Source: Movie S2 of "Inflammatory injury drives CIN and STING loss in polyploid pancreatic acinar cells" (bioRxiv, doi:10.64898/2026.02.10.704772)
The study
Many acinar (enzyme-secreting) cells of the mouse pancreas carry two nuclei. The authors grow organoids from freshly isolated, untransformed mouse acinar cells embedded in Matrigel, a model of the acinar-to-ductal change that follows pancreatic injury, and follow what happens to mononucleated and binucleated cells.

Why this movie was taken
To follow a binucleated cell live inside an organoid at day 8 of culture. Cells come from H2B-mCherry mice, so chromatin in all nuclei is labelled (magenta); cell borders are not labelled here. Blue outlines are annotations drawn by the authors on the nuclei of the cell of interest. No drug treatment is mentioned. Single panel, maximum intensity projection of a z-stack (probably confocal with 2 µm steps, from the methods). The printed clock runs from 00:00 to 10:30, read as h:min because the methods give one frame per 10 min and the file has 64 frames. Scale bar 10 µm.

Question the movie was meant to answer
What do the two nuclei of the outlined cell do over time, and what becomes of their chromatin?

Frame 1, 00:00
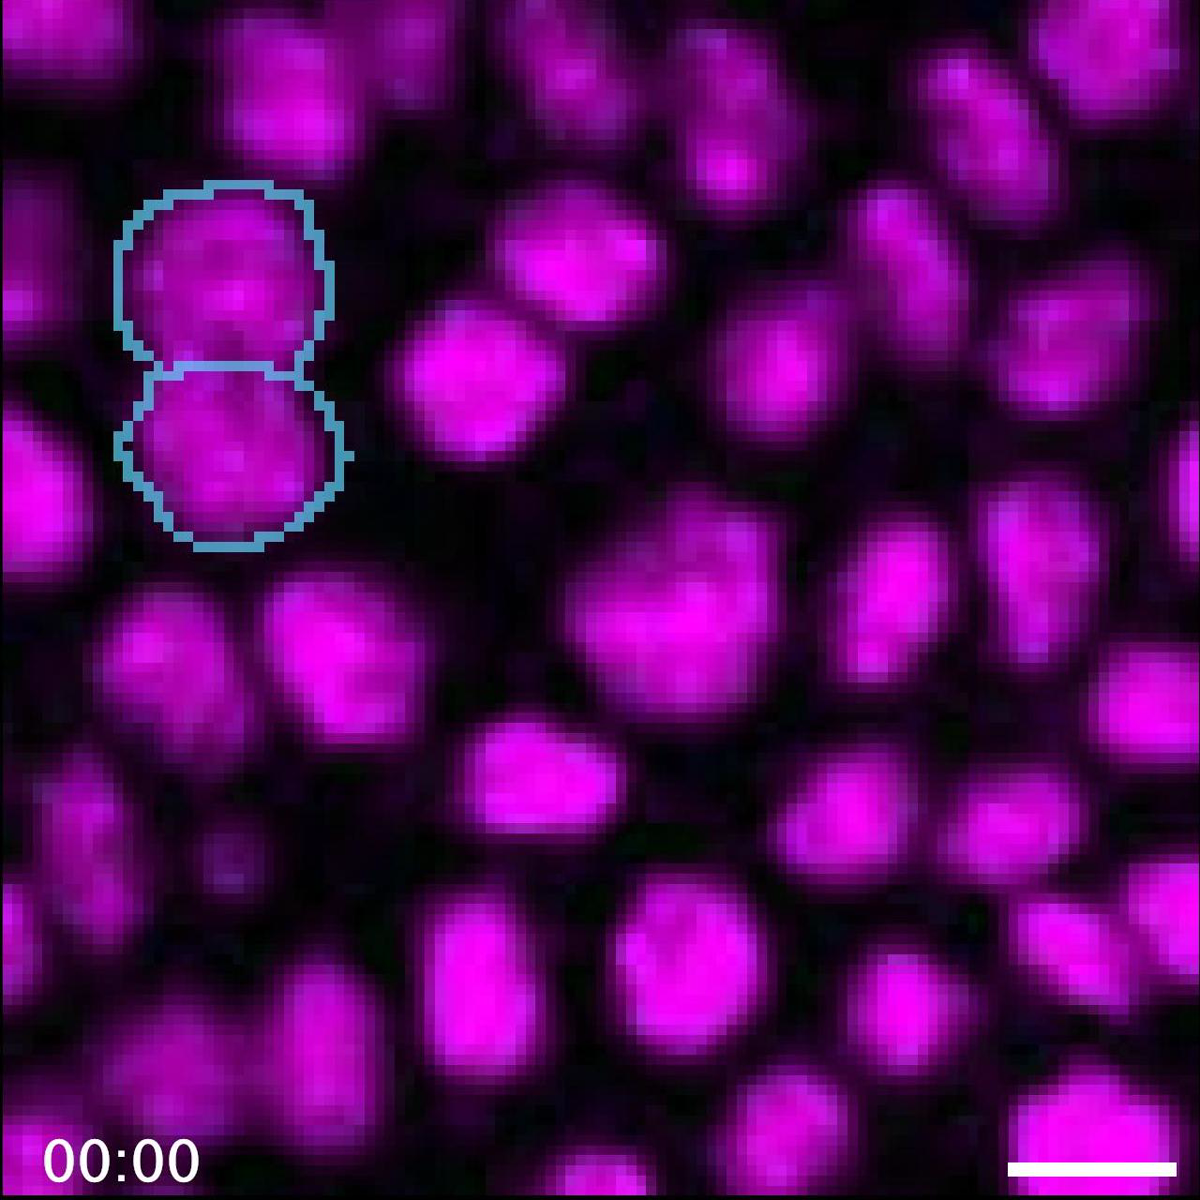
Pancreatic acinar cells make and secrete digestive enzymes and rarely divide in the healthy adult. Many carry two nuclei, a state that in other tissues usually comes from a mitosis that skipped cytokinesis. After injury, acinar cells can lose their secretory identity, take on duct-like features and re-enter the cell cycle, and these Matrigel organoids model that switch. The experiment asks whether a binucleated cell stays at rest, dies or divides. If it divides, it also asks whether the two nuclei act in step, since they share one cytoplasm and its cell-cycle regulators, and how their chromatin is then shared out.

At the start, the outlined cell is in interphase. H2B-mCherry fills both nuclei as diffuse, slightly mottled chromatin, with no condensed chromosomes or metaphase plate. The two nuclei lie pressed together and match in size and texture, consistent with a shared cell-cycle stage. Each is about 12 µm across, larger and dimmer than most neighbours, so their chromatin is probably more spread out, perhaps in preparation for division, though the projection cannot give volume or DNA content. That they share one cell rests on the authors' annotation, because borders are unlabelled. The surrounding nuclei, round to oval, also look interphase.

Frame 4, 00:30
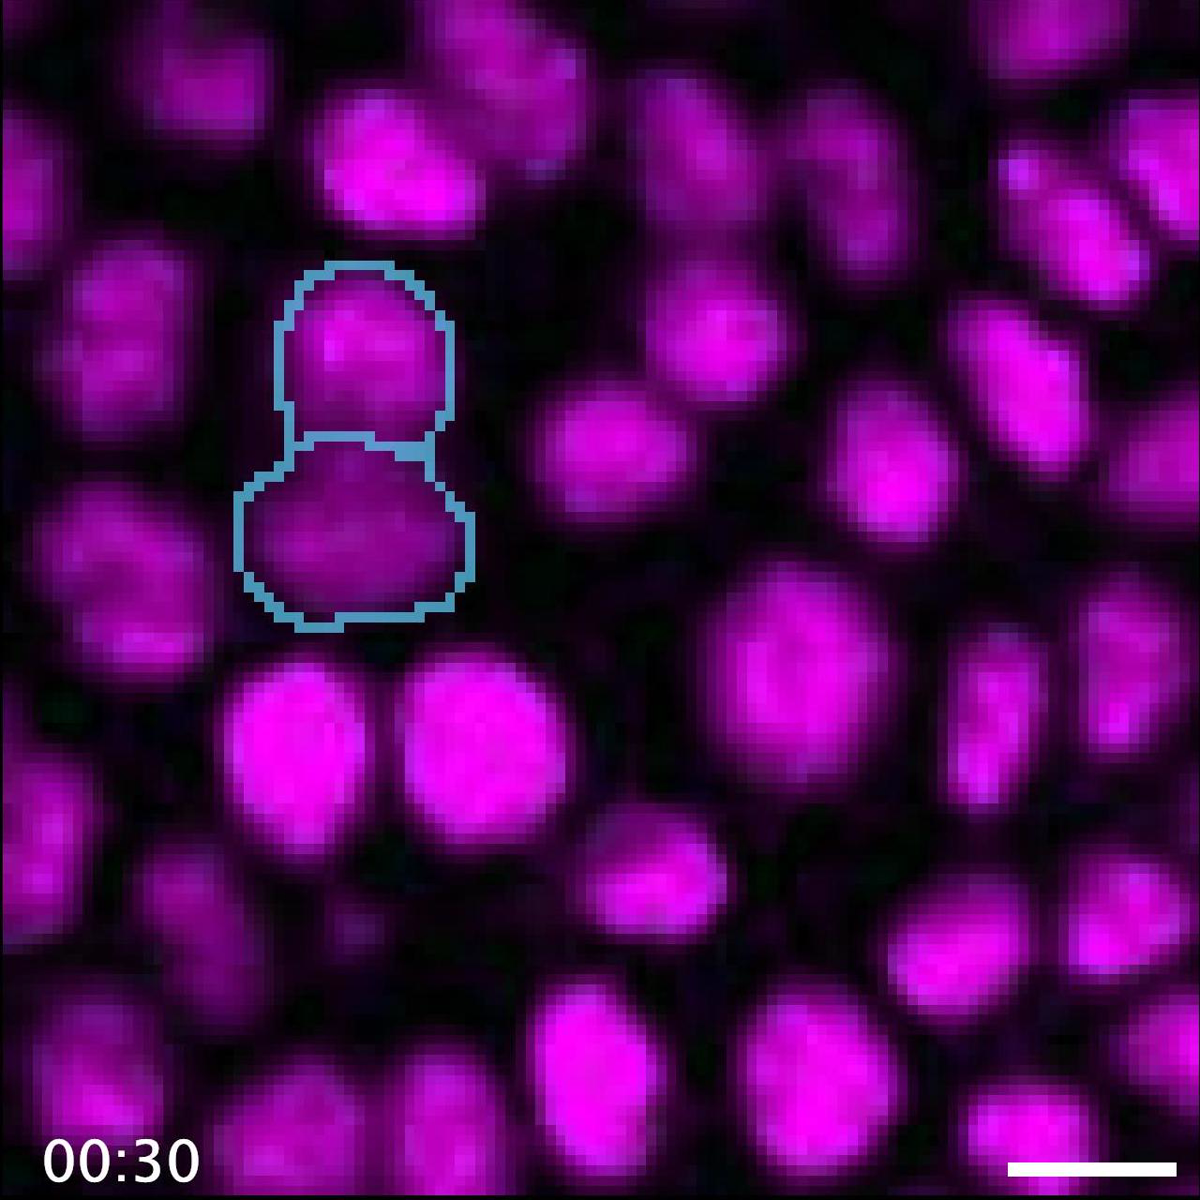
The binucleated cell stays in interphase, with its two nuclei still pressed together. H2B-mCherry remains spread through both, without the compact, thread-like chromatin expected once mitosis begins, so 30 minutes brings no visible commitment to division.

The nuclei are soft enough to change outline: the upper one now looks narrower, about 10 µm across, and the lower one broader, about 14 µm. They may be pressing on each other or tilting, and the projection cannot separate these. Their brightness does not show that they have fallen out of step, because the upper nucleus was the dimmer one at 00:10 and the lower one is dimmer now. A neighbouring nucleus also brightened within 10 minutes, so depth or tilt probably contributes, which weakens my earlier reading of dimness as spread-out chromatin.

The pair and its neighbours travel together by roughly 9 µm, keeping their arrangement. The organoid is therefore probably drifting or rotating in the gel, rather than this cell migrating.

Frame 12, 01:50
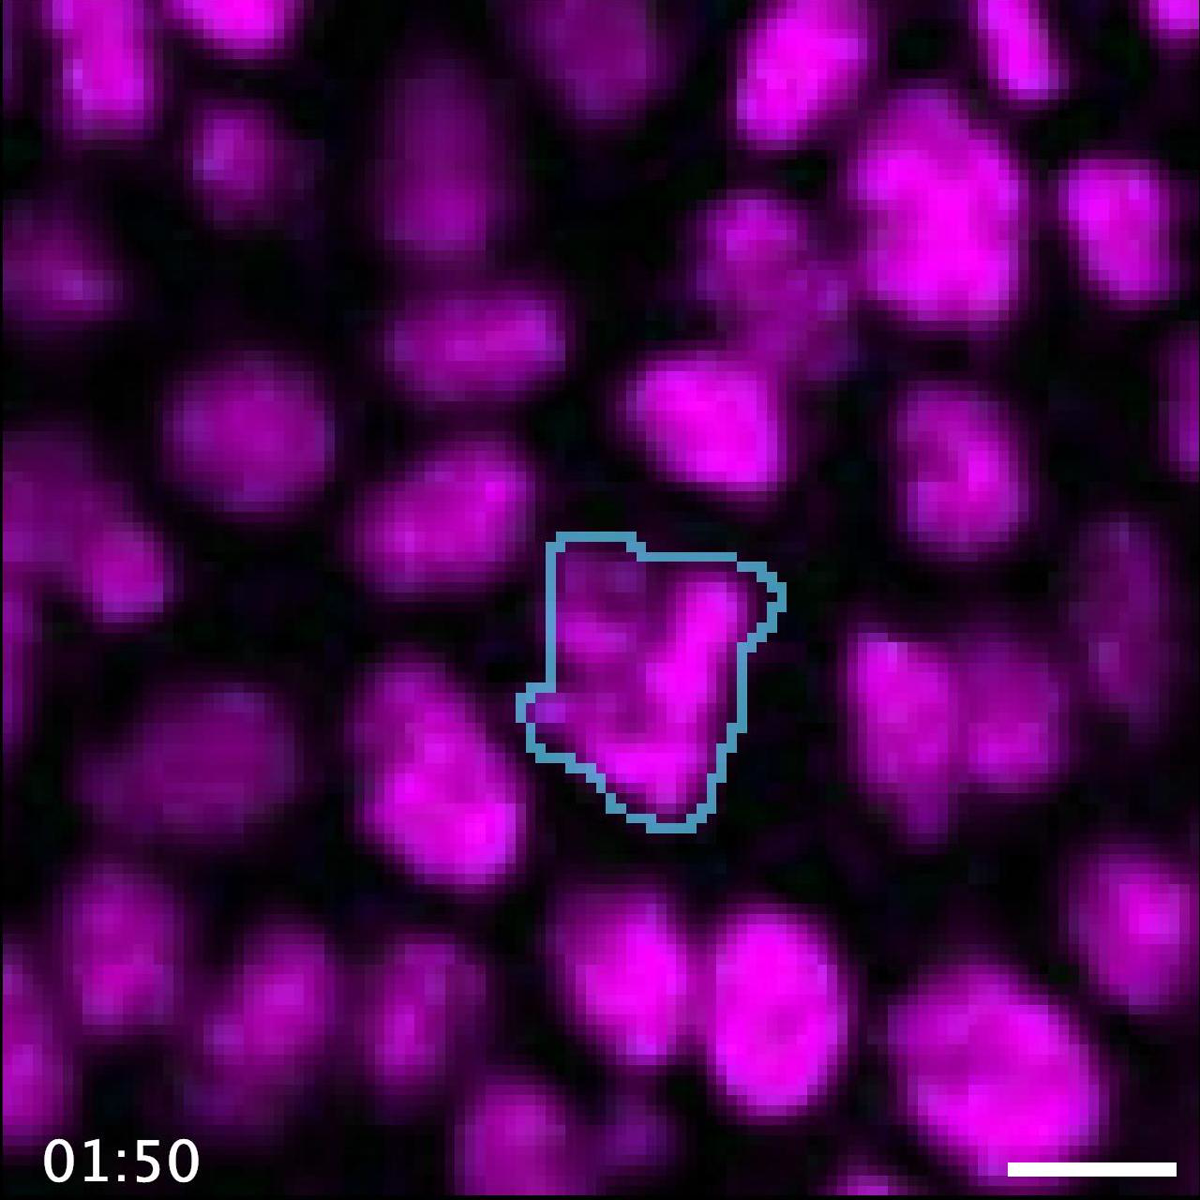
The binucleated cell has left interphase and entered mitosis, with both nuclei acting together. At 01:10 the H2B-mCherry is still even in both. By 01:20 a bright patch appears in the lower nucleus only, and by 01:30 both hold coarse bright clumps, strongest where they touch, while two outlines can still be drawn. By 01:40 the chromatin forms one bright, irregular mass around a dark gap. The nuclei therefore begin condensing within about 10 minutes of each other and join within about 20. Both envelopes have probably broken down, although they are unlabelled. Such near-synchrony fits a shared cytoplasm, where active Cdk1-cyclin B would reach both nuclei; the lower one's slight lead could be real or come from depth.

The dark gap at 01:40 could be space taken up by a forming spindle, as in prometaphase rings, or what remains between the two chromosome sets. By 01:50 much of the chromatin forms a bright, bent bar along one side, with dimmer lobes opposite, so chromosomes are probably being gathered but not yet all on one plate. The bar may be a plate forming edge-on, or one arm of a multipolar arrangement; without labelled spindle poles I cannot tell. No chromosomes have separated into daughter sets. The whole neighbourhood keeps drifting with the cell.

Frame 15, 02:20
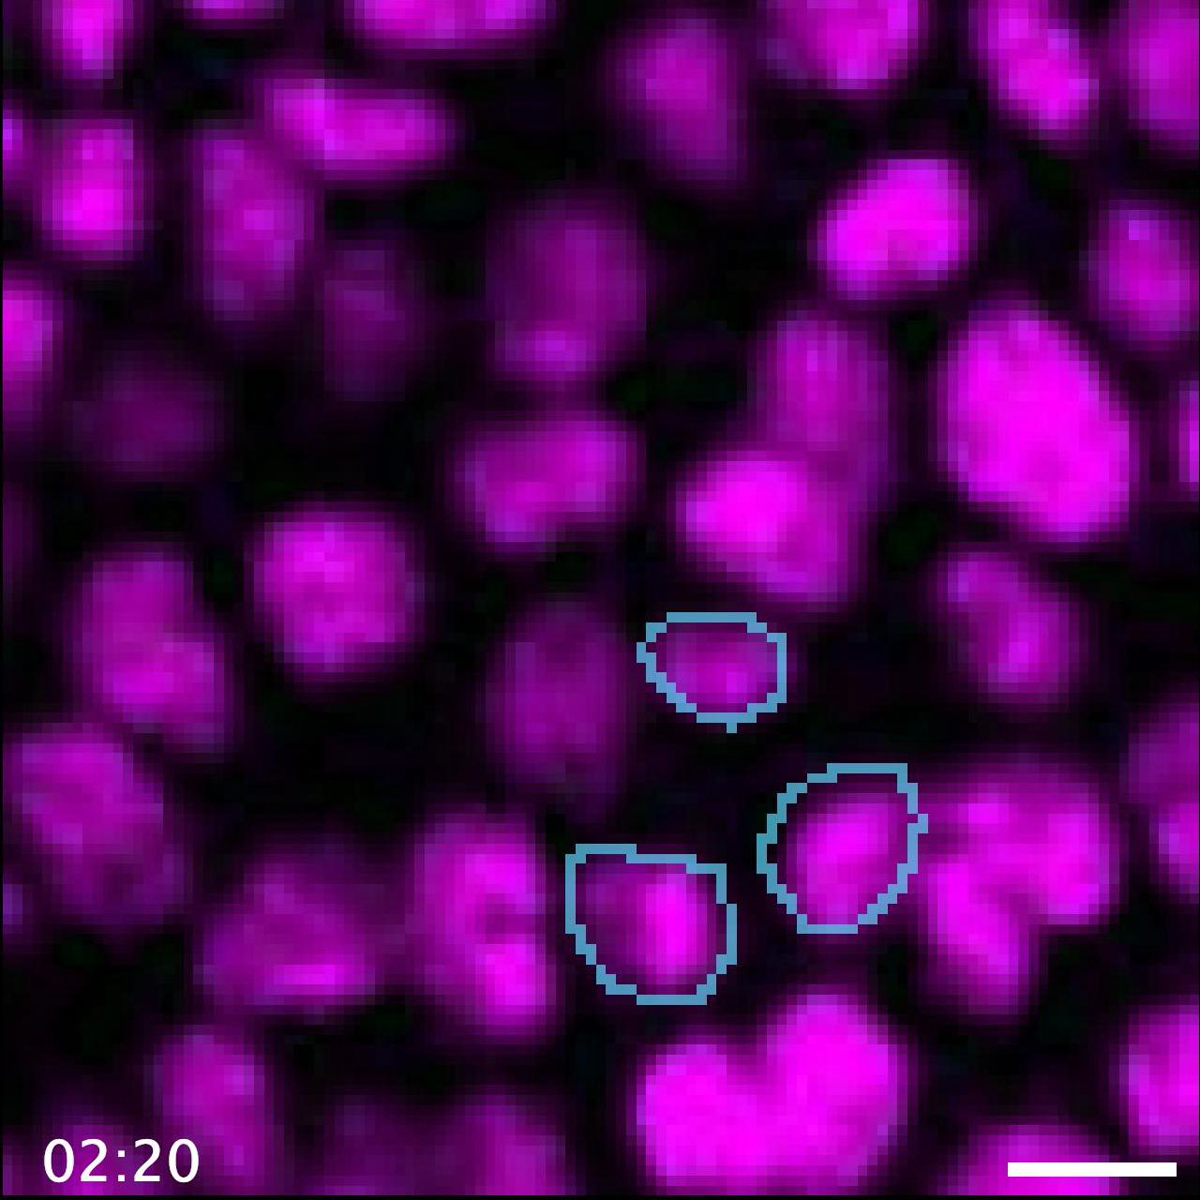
The binucleated cell's chromatin has separated into three sets, so this looks like a multipolar anaphase. By 02:00 three compact H2B-mCherry masses lie in a triangle, about 9-10 µm apart, and by 02:10 about 13 µm apart. Most of the pulling is then over: two of the gaps stay at 12-13 µm at 02:20, while the third widens to about 16 µm, through late spindle elongation or tissue movement. The bar and lobes at 01:50 now read better as arms of a branched metaphase plate than as one simple plate.

Three sets from two nuclei suggest that their chromosomes mixed on a shared tripolar spindle. A binucleated cell often enters mitosis with extra centrosomes, and incomplete clustering of these gives tripolar spindles in cultured tetraploid mouse cells (PMC3208627). Two neighbouring bipolar spindles whose inner sets merged, or a fourth set hidden in depth, remain possible.

The shares look unequal from the start. The uppermost set is already the smallest at 02:00, and through 02:20 it holds only about 20-23% of the trio's H2B-mCherry, where equal shares would give a third. Projected brightness cannot measure DNA, so this is suggestive only. At 02:20 the sets dim and spread, perhaps in early decondensation. Whether cytokinesis follows cannot be seen without labelled borders.

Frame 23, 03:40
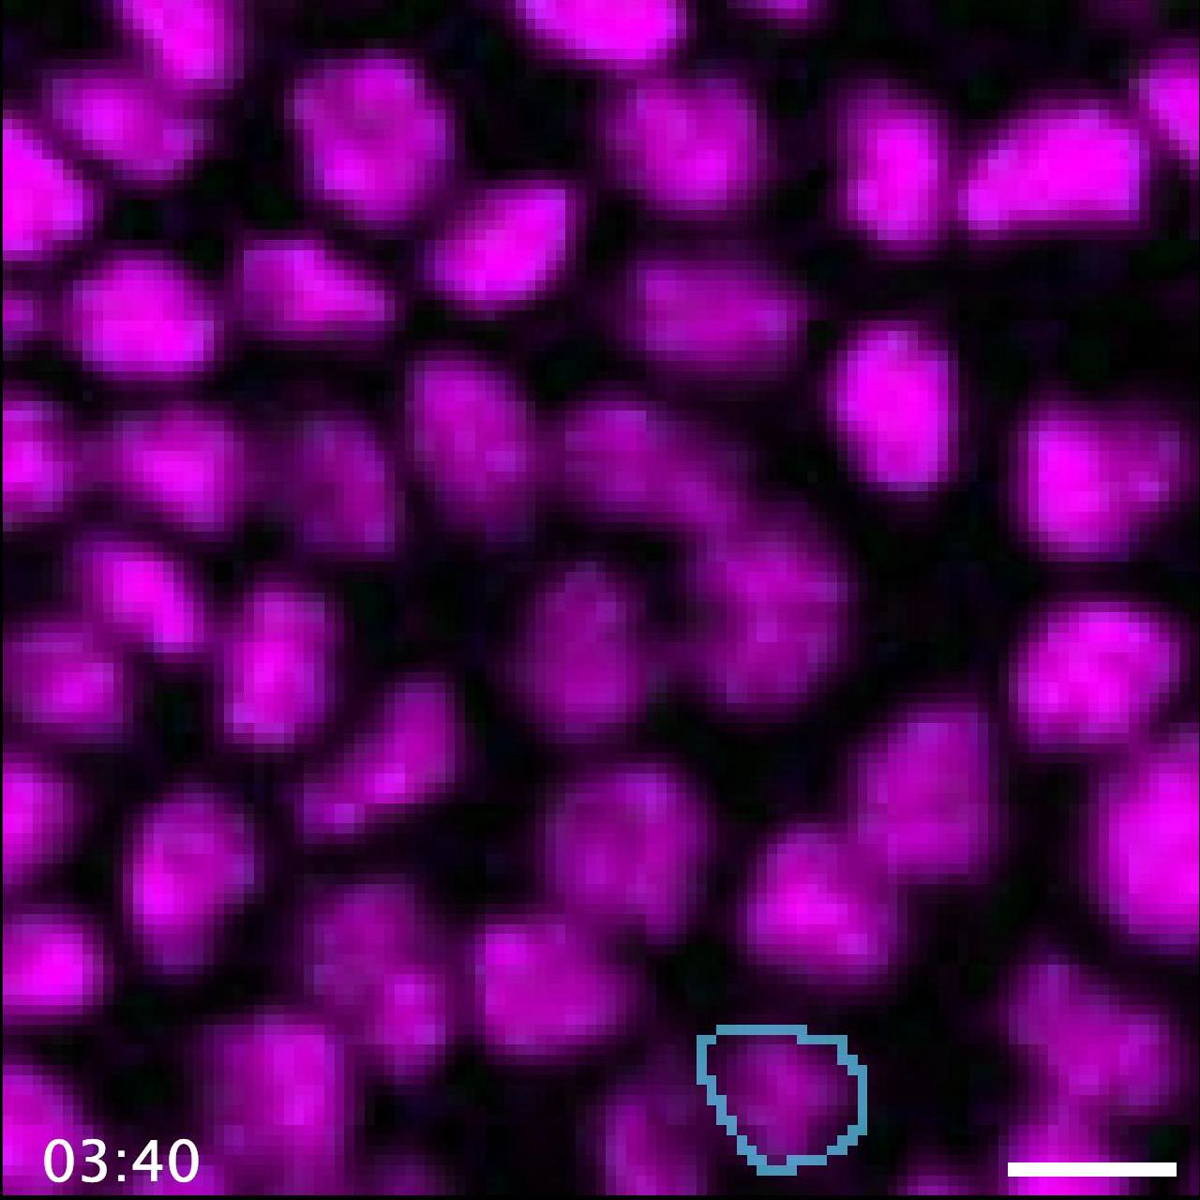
The three chromosome sets have become three interphase-like nuclei, so the cell has left mitosis. The H2B-mCherry signal, still concentrated in part of each outline at 02:20, spreads out over the next 30-40 minutes as the nuclei round up. This supports the earlier reading of decondensation. Nuclear envelopes have probably re-formed around each set, with import of protein swelling the nuclei.

The three nuclei remain distinct while they can be seen, but they do not keep their spacing. The smallest nucleus and one sister draw together from about 12-13 µm apart at 02:50 to about 9 µm by 03:20, when their outlines touch, while the third stays roughly 16-17 µm from the smallest until it begins to leave. The two nuclei may share one cell, or two separate daughters may be settling against each other; no fusion is seen. The uppermost remains the smallest, about 8 µm across against 8-10 µm for the others at 03:00, which is consistent with unequal chromosome shares but cannot measure DNA.

Only that uppermost nucleus is still in view at 03:40. The other two have not died or fused: they and their neighbours drift together by roughly 24 µm, carrying them out of the field. Whether the three nuclei now occupy one, two or three cells remains unresolved without labelled borders.

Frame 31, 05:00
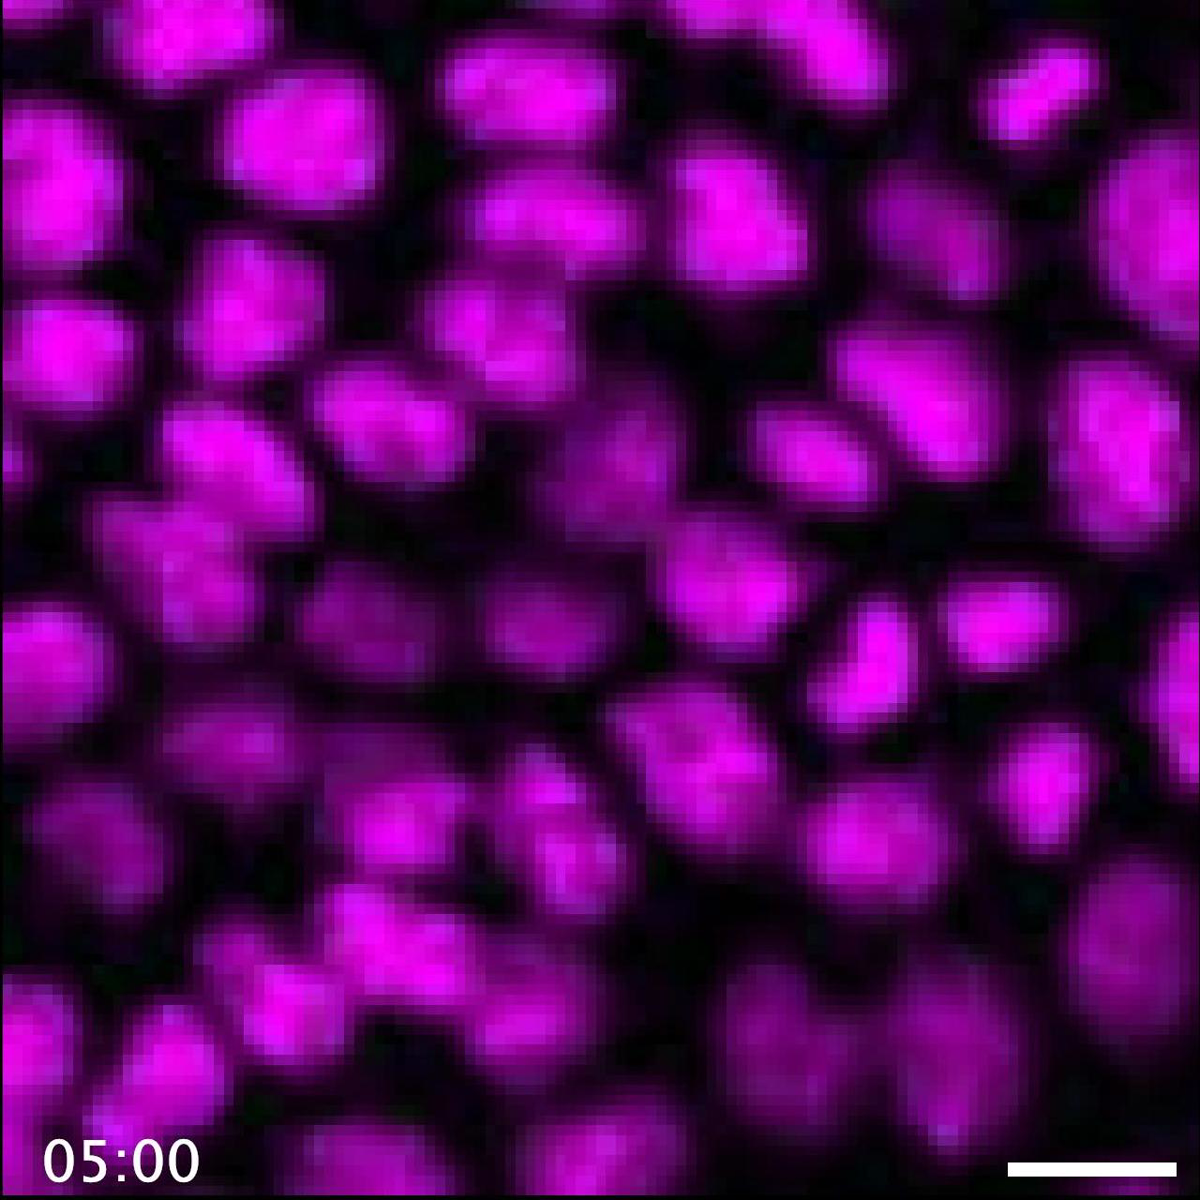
The three-nucleus outcome can no longer be followed: the last outlined nucleus shrinks to a sliver at the field edge by 04:10 and is gone by 04:20, carried out with its neighbours by the organoid's continued drift. It shows no fragmentation or condensation before leaving, but its later fate is unknown.

The surrounding organoid is still proliferating. At 03:40 a neighbour has a bright, bar-like chromatin mass that resembles a metaphase plate, and by 03:50 two compact, parallel H2B-mCherry sets lie about 10 µm apart in its place, as in ordinary bipolar anaphase.

Two adjacent neighbours then separate their chromosomes almost together. In one, a large, mottled nucleus at 04:20 becomes a bright, notched mass at 04:30 and an 11 µm plate at 04:40. Beside that intact plate, two compact sets already lie about 6 µm apart, so they must come from another cell. By 04:50 there are four sets. Two with parallel long axes flank the former plate, about 11 µm apart; the other two lie about 14 µm apart, centred where the earlier pair should have drifted. Two bipolar anaphases crossing close together explain this better than a second three-way division, although three of the four sets do form a triangle. Unlabelled borders hide whether either cell was binucleated.

